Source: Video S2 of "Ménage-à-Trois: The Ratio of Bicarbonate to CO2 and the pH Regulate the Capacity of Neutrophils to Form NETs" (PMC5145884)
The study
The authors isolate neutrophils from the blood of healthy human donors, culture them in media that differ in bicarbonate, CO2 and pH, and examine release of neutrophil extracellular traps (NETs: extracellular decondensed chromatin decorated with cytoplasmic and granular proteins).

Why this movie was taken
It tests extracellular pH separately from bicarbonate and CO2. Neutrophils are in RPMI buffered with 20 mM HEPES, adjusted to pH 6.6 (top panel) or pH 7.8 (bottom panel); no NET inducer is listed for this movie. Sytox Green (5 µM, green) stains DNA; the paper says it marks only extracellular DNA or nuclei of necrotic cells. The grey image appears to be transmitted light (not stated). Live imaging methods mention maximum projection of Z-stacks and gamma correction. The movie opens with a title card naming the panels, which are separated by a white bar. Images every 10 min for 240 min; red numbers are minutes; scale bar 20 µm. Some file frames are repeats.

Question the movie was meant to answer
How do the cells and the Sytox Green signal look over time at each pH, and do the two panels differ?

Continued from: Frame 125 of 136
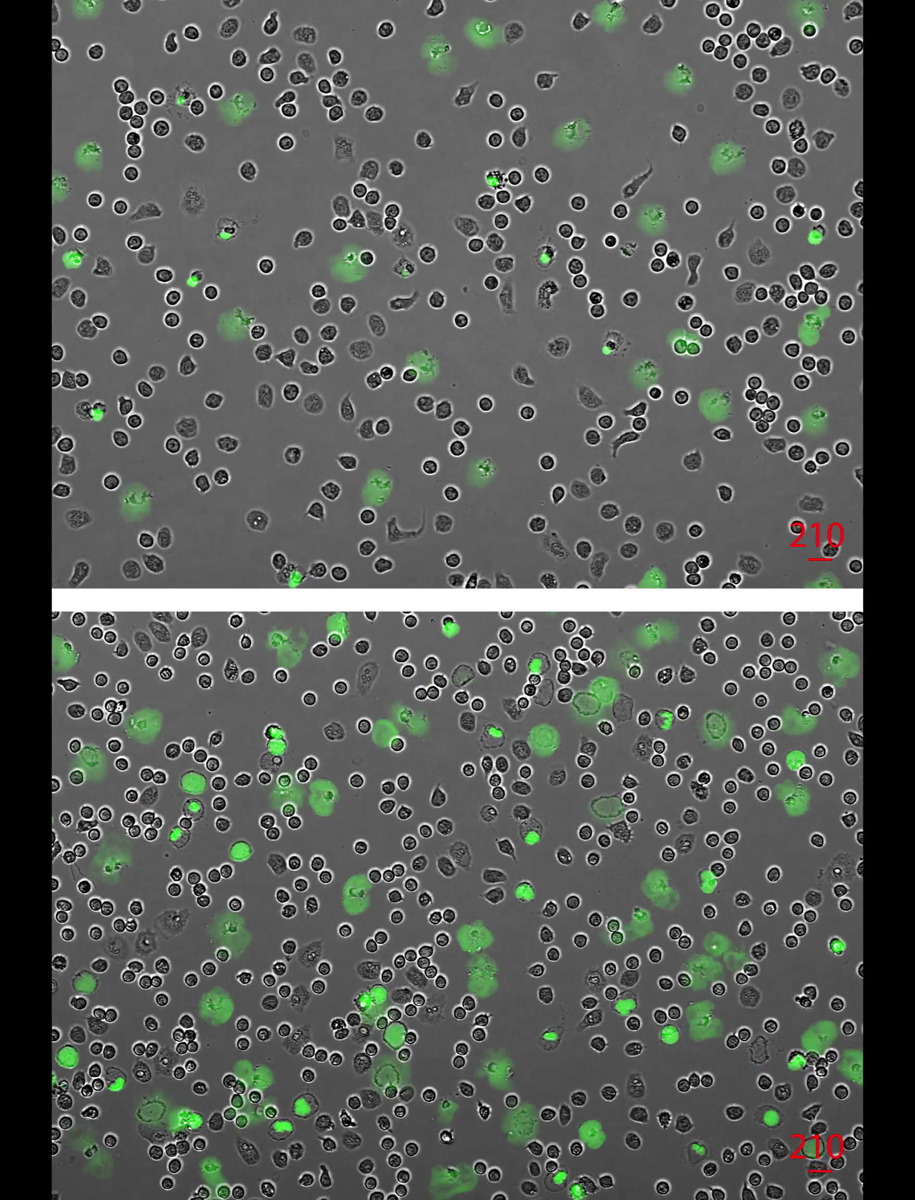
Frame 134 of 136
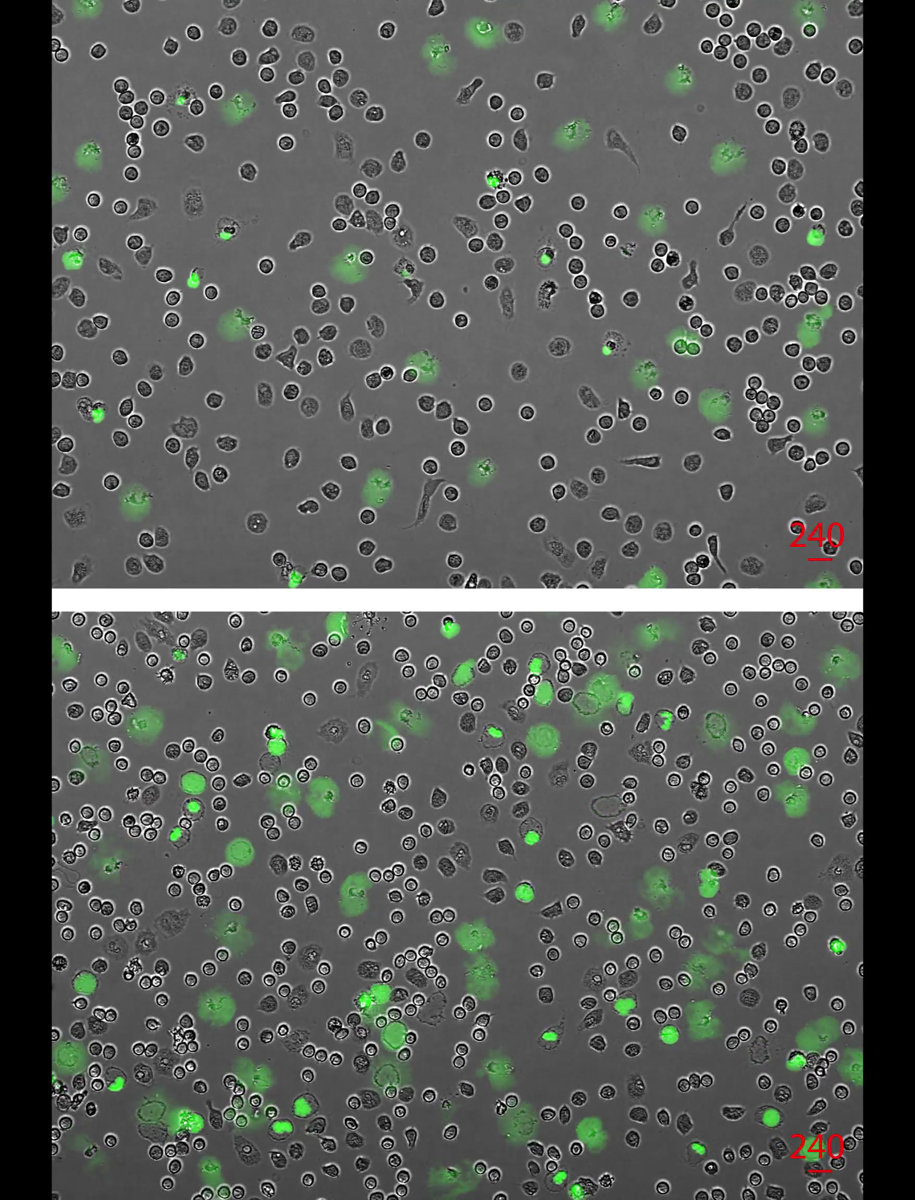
At pH 7.8, neutrophils keep entering the smooth-outline death to the end, while DNA from earlier deaths disperses. Two smooth cells, dye-free or barely labelled at 210 minutes, fill by 220 and brighten to 240. A pale neighbour instead becomes compact and bright within 10 minutes, again showing that this pale stage does not always end in cell-wide filling. A spread granular cell has just turned smooth, still excluding Sytox.

Two cells that had held their DNA brightly for many frames open by 240 into wider, fainter clouds, as chromatin escapes their outlines. The oval cell fades to an empty outline, and several clouds thin. One disc becomes a narrow curved band, like the earlier plume a sign of drawn-out chromatin, probably sheared by flow or pulled by moving cells. Nuclease digestion could also contribute to the fading. Several small round cells at pH 7.8 also become spiky, either red cells crenating or neutrophils blebbing; most stay dye-free.

At pH 6.6, old discs barely change, while long-tailed cells still crawl. Alkaline medium therefore appears to favour NET-like release without an added inducer, though many cells survive. One crowded field, without protein markers, cannot prove NETosis or identify whether oxidase, calcium or PAD4 sets this pH dependence.

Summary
Human neutrophils can release decondensed chromatin as their membranes fail. Sytox reports DNA exposure but not the pathway. At zero, both media held mostly living, partly adherent cells and a minority of leaky ones. Chromatin in those leaky cells loosened at once, faster at pH 6.6, probably by passive swelling; by the end it had spread about fivefold in area in both media.

From about 40 minutes, and repeatedly from 70 to 80, spread neutrophils at pH 7.8 lost their granular texture and became smooth, clear-edged cells. Many filled with Sytox 10–30 minutes later, suggesting that chromatin had dispersed before the plasma membrane leaked. Haloes extended beyond one outline by 110 minutes and several by 150–170; between 170 and 240 minutes some cells faded to ghosts, probably as DNA dispersed or was digested. Compact deaths ran alongside, some after the same smooth stage.

At pH 6.6, new deaths were few and compact, while tailed cells crawled to the end. Alkaline activation of the oxidase, calcium entry or PAD4 could explain the contrast, but none was measured. Elsewhere, unstimulated neutrophils also release slightly more DNA as pH rises from 6.6 to 7.8 (PMC5767187).

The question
The panels differ, and the movie shows this clearly, but it answers only partly whether the difference is NETosis. They begin broadly similar (frames 62–68). By 100 minutes (frame 92), smooth-outline deaths are evident only at pH 7.8. By 240 minutes (frame 134), separate Sytox signals have risen from 26 to 36 at pH 6.6 and from 32 to 79 at pH 7.8, where they include filled cells, haloes, ghosts and compact nuclei. The alkaline field holds only about 1.5 times as many cells, so crowding does not explain the gap. Many cells in both stay unlabelled, including most of the small, round, stationary ones, whose identity is uncertain. In the paper's PMA movie at 48 mM bicarbonate, cells go through the same granular, smooth and filled stages, which supports a NET-like reading. Only one field per pH is shown, and no granule protein or citrullinated histone is marked, so NET-like release is the safest description.

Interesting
1. At pH 7.8, loss of granular texture precedes Sytox entry. It could mark granule breakdown, cytoskeletal disassembly and chromatin swelling; in other work chromatin fills the cell before the membrane ruptures (PMC6138659). I am confident of the order in several cells, less so of the cause, because a few smooth cells end with compact nuclei. A permeant DNA dye with membrane and granule reporters, imaged every minute, would test it, with elastase, PAD4 or oxidase inhibitors.

2. Some filled cells lose their DNA signal and leave outlines, while neighbours stay bright. DNA may diffuse away, be sheared off or be digested. The loss is clear, its route uncertain, and one old disc at pH 6.6 fades too, so it is not confined to alkaline medium. DNase inhibition, still medium and measurement of DNA in the supernatant would separate these.

3. Already leaky nuclei swell faster at pH 6.6, about 2.3-fold in area by 20 minutes against 1.6-fold at pH 7.8, so acid does not prevent chromatin loosening once membranes fail. The pH-sensitive step may therefore lie upstream, in living cells. Confidence is moderate to low because starting damage and size differ. Permeabilising neutrophils identically at each pH, with and without protease inhibitors, would test this.

